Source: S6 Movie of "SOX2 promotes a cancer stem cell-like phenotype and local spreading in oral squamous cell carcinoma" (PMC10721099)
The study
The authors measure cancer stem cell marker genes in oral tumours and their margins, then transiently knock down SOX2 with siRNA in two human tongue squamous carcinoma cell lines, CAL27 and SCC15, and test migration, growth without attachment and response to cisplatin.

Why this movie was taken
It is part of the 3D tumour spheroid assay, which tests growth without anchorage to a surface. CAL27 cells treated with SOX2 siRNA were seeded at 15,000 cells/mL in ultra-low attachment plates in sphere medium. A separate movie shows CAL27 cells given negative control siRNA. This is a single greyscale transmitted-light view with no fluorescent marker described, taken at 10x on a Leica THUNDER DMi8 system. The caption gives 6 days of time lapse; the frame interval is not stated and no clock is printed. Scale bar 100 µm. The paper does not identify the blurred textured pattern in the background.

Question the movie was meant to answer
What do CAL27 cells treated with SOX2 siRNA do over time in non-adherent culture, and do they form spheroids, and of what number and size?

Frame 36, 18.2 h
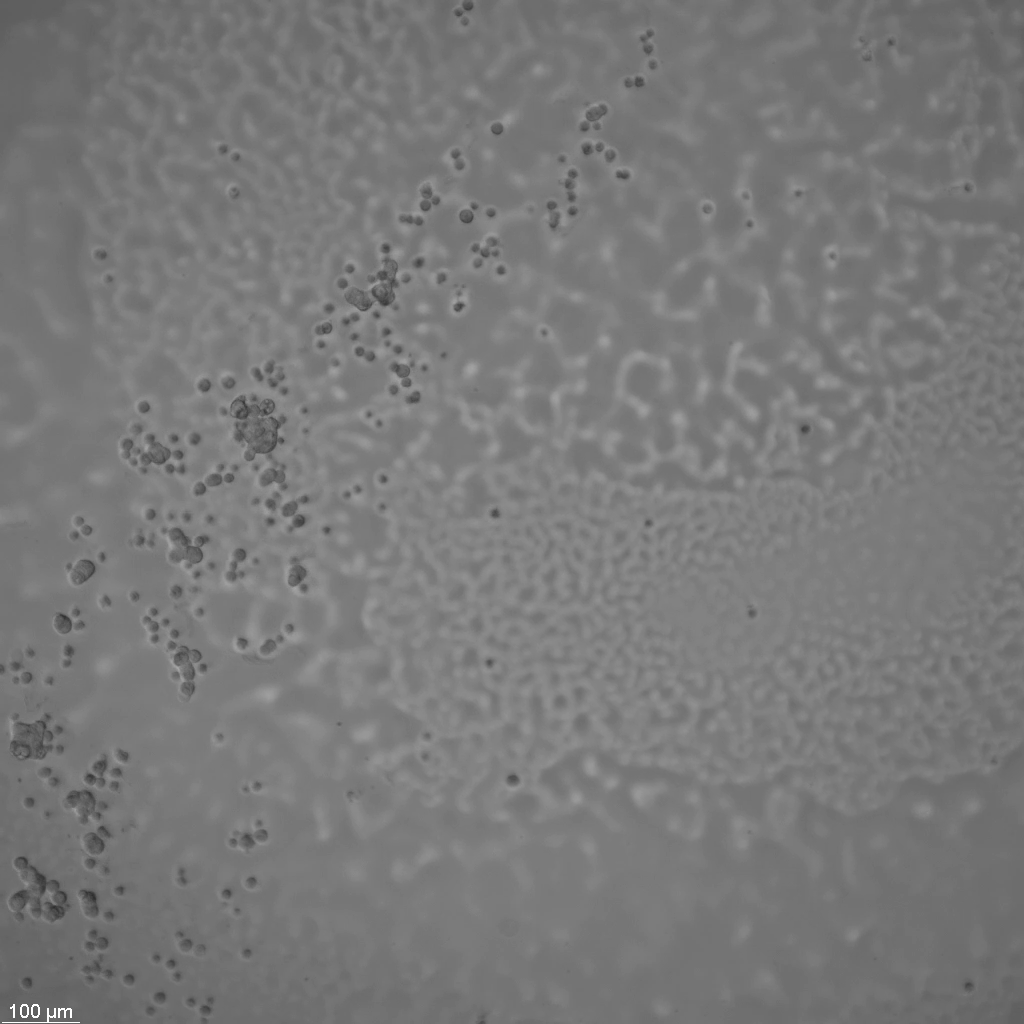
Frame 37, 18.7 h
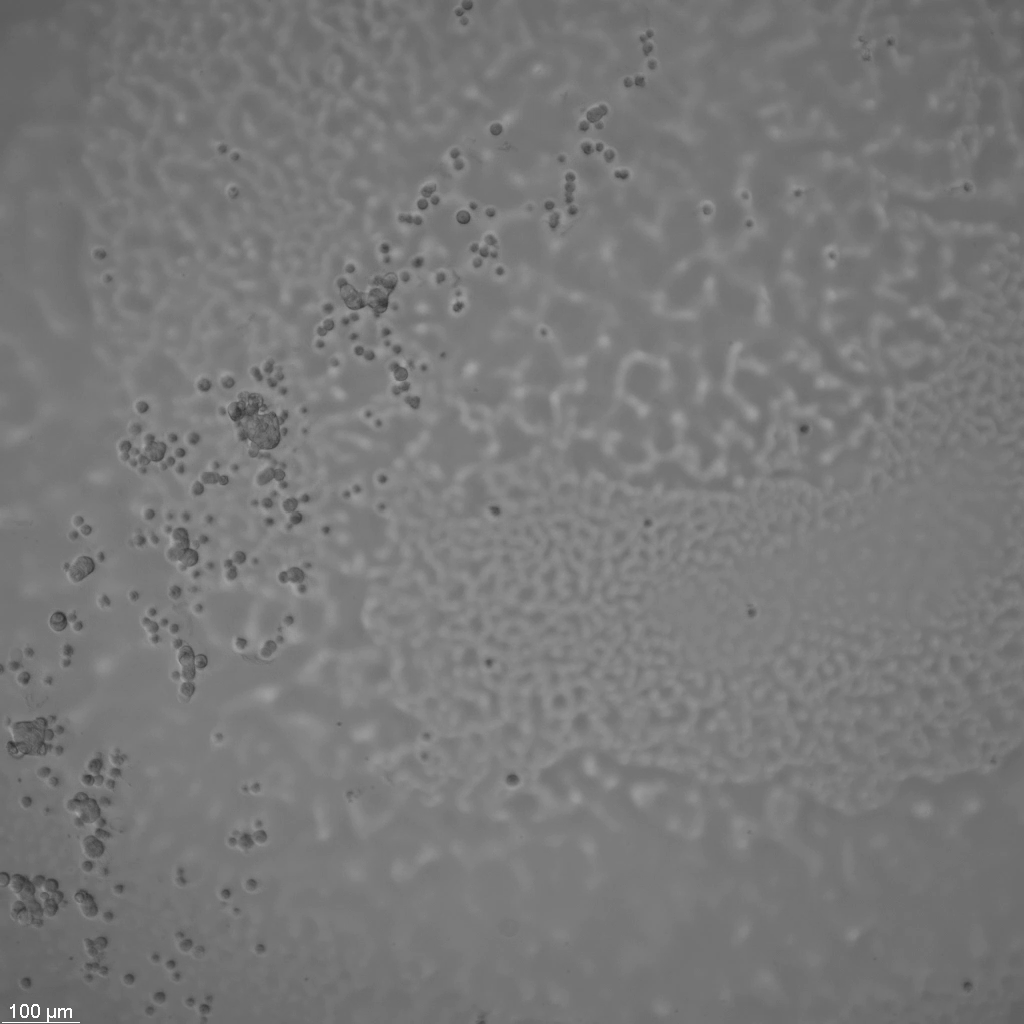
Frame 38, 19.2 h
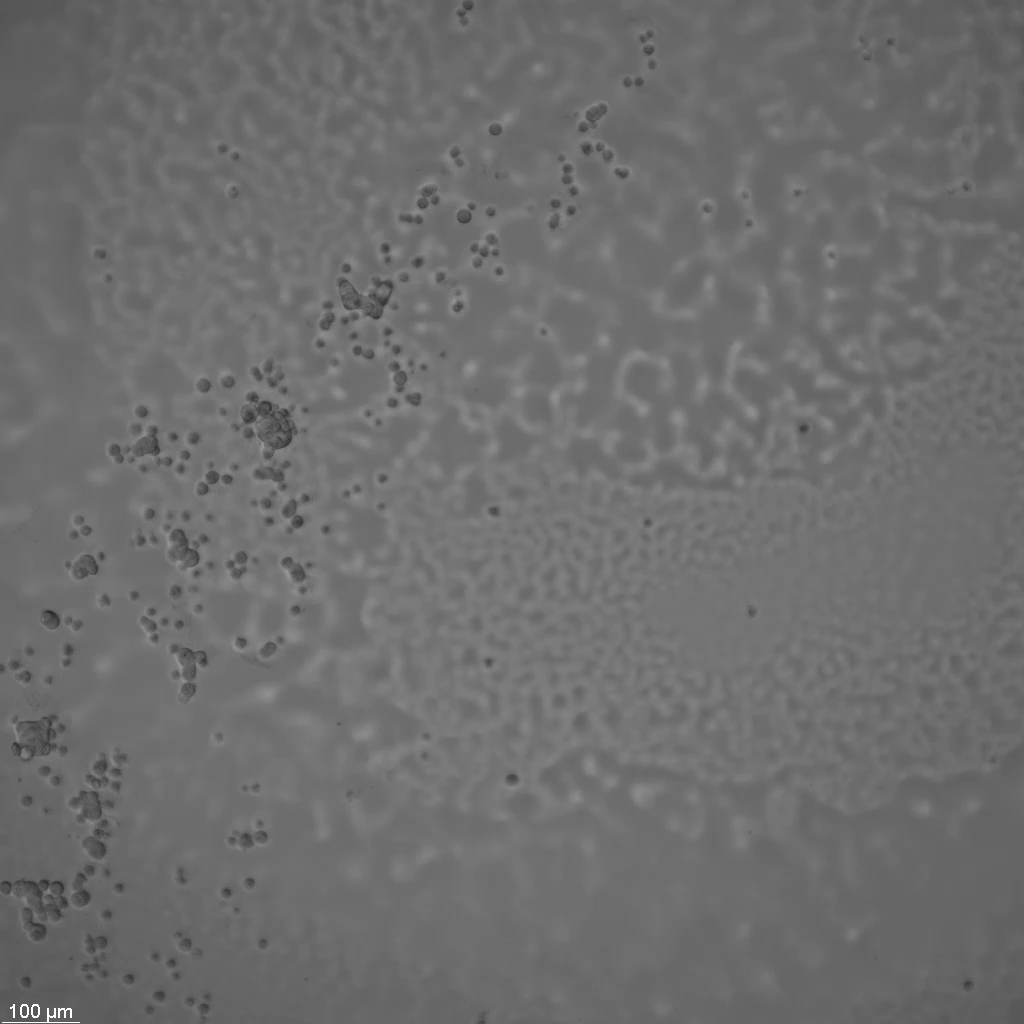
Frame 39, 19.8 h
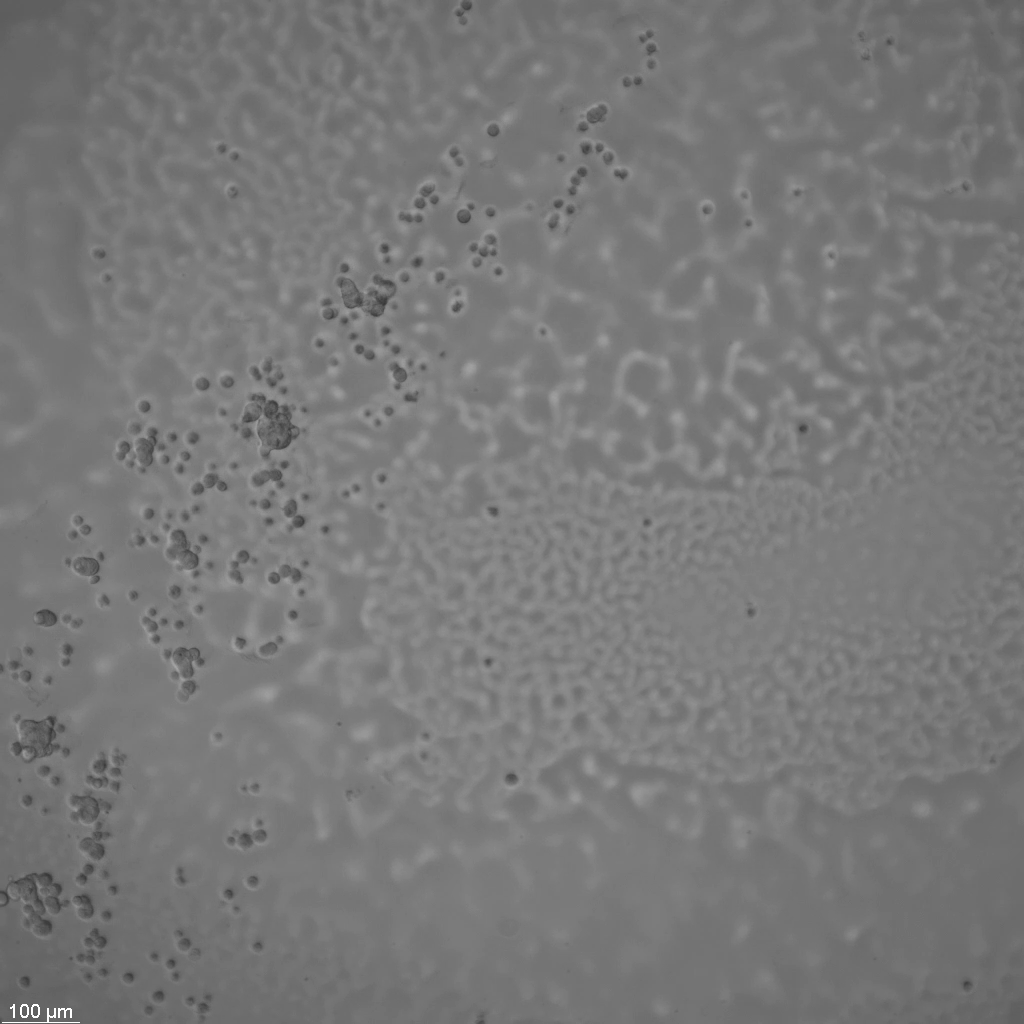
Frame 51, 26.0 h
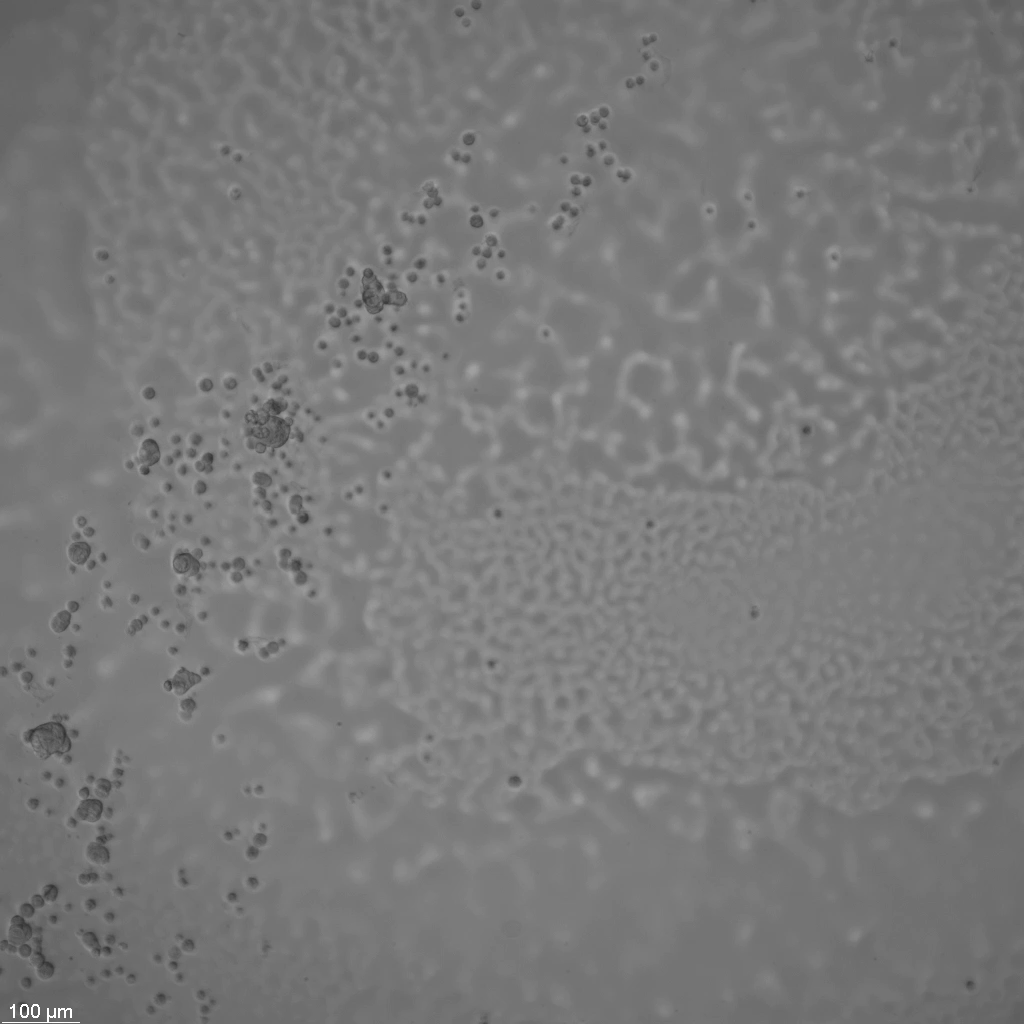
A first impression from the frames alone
Cells that aggregate within hours later sit as close neighbours without rejoining: apparent loss of aggregation competence or capture by the surface. In the frames, loose cells gather into strands and knots within about 8 h. From about a day on, most singles keep the same positions for days, although many lie about one cell diameter from a neighbour or a cluster. The same cells therefore seem to pass from mobile and cohesive to immobile and non-joining. Two mechanisms could explain it. Shed cells may be dead or have lost surface cadherin. Or cells on the underside of a rocking cluster may stick to imperfectly passivated plastic and be left behind, so shedding would be a contest between cell-surface and cell-cell adhesion, not expulsion. The second would be an unexpected confound in an ultra-low attachment assay. Neither is shown directly.

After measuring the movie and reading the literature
Loose SOX2-knockdown cells lock in place
In one non-stick well of tongue-cancer cells treated to lower SOX2, loose cells moved and gathered at first, but by the last day 543 of 579 cell sightings stayed fixed over four hours, against 98 of 210 in the matching control well; the cause was not tested.

What cannot be answered comes first: no stain or flushing test shows whether these cells are dead, stuck or no longer able to adhere to one another, and there is one field per condition.

Cancer cells in a non-stick well normally drift together and compact into spheroids. In this SOX2-knockdown well they gather within hours, but then a growing crowd of small round cells stands still beside dwindling clusters.

The stillness is real. Over four hours, 128 of 268 loose-cell sightings kept their place at 2-12 h, 404 of 481 at 26-40 h and 543 of 579 at the end. About half were therefore still from the outset; the finding is a strong rise, not a complete switch. Sightings repeat cells between windows. Most singles reached by clusters from 26 h on were still in place a day later (70-81%), but 19-30% were not, so rejoining becomes less common and does not stop.

Some fixed cells are left by clusters. One cluster can be watched moving away from cells at its old site. Of 79 cells fixed at 4-25 h, 58% had a cluster there just before, against 31% by shuffled timing; after 72 h there is no excess. No cell was followed into and out of a cluster, so 'the same cells' is inference.

The SCC15 knockdown movie repeats the rise (183/358 to 607/634). The two controls end at 98/210 and 119/251. My first control measurement was faulty: two CAL27-control windows were misaligned. Realigned data reduce, but keep, the contrast. It also survives among isolated cells, where neighbours cannot easily push: 143/150 and 207/215 in knockdown against 50/80 and 63/96 in controls. Less stirring thus explains only part.

Declining viability with passive holding is my preferred cause. Cells shrink and clusters lose area, and displacement is below that expected from free diffusion, a textbook inference. Against it, small control cells are not generally fixed, larger knockdown cells are, and control singles also shrink late without locking. Both knockdown wells have a background texture that controls lack, so a well effect remains open.

Fig 5A, the only figure of this assay, shows smaller knockdown spheroids, but also loose cells around SCC15 controls. The text passages read give sphere number and size only. The nearest paper opened, PMC11327450, shows that loose cells depend on plate brand. What is left as new is the timed locking in two knockdown wells and not in two controls. Annexin V/PI staining, gentle flushing and re-aggregation on agarose would decide.

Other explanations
1. Living cells caught on imperfect low-attachment plastic, about 15%. For: larger cells also fixed; early deposition, 58 v 31%. Against: most stay round; clusters in the same field still move; no deposition excess after 72 h.
2. Well-specific surface or medium difference, not SOX2, about 20%. For: both siSOX2 wells have a blurred texture both controls lack; one field per condition; S6 singles were smaller at frame 1 (11.8 v 14.2 µm; focus may contribute). Against: all four wells start alike (0.38-0.51).
3. Loss of surface cadherin in living cells, about 5%. For: most contacted cells stay put. Against: the paper states E-cadherin slightly rises after knockdown (bulk); does not explain fixation.
4. Less stirring, because few large live spheroids remain: contributor, about 30%, overlapping. For: control singles near others move more (fixed 48/130 in S5, 56/155 in S7) than isolated ones (50/80, 63/96). Against: isolated siSOX2 singles remain far more fixed, 0.95-0.96 v 0.62-0.66.
5. Registration artefact: real for part of the first S5 result, corrected; under 3% for the remaining contrast.

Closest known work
Nearest: PMC11327450 (opened). HaCaT in six low-attachment plates: loose cells and satellites cover about 4% of the area in plates B, D, E (E = Corning Costar) and <0.5% in A, C. Same: loose cells beside spheroids, plate-dependent. Left as new: their time course of becoming fixed, and its presence in two siSOX2 wells but not two control wells.
PMC5340403 (opened): assembly as substrate adhesion against cell cohesion; same principle, different cells, deliberately adhesive substrates.
PMC7865010 (opened): cells drift and aggregate in low-attachment wells; tethering prevents both. Same link of immobility to non-aggregation; tether deliberate.
PMC6535219 (opened): CAL27 selected for anoikis resistance by suspension; makes death of detached cells plausible, no shedding movies in passages read.
PMC13248798: search abstract only; revolving clusters collect particles.

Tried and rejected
Detection by full LoG timed out, replaced by DoG. Linked tracks lose most early and control cells and were not used for comparison. A check control values replaced by a check after the S5 registration failure. My first statement that isolated control singles are mostly still rested on n=9-15; the larger test gives 62-66%, against 95-96% in siSOX2. Rejected: only small cells lock (larger ones do too); every fixed cell is deposited by a cluster (no excess after 72 h). Not possible from these files: viability, cadherin, flushing, re-aggregation. Not done: following one cell through a cluster.

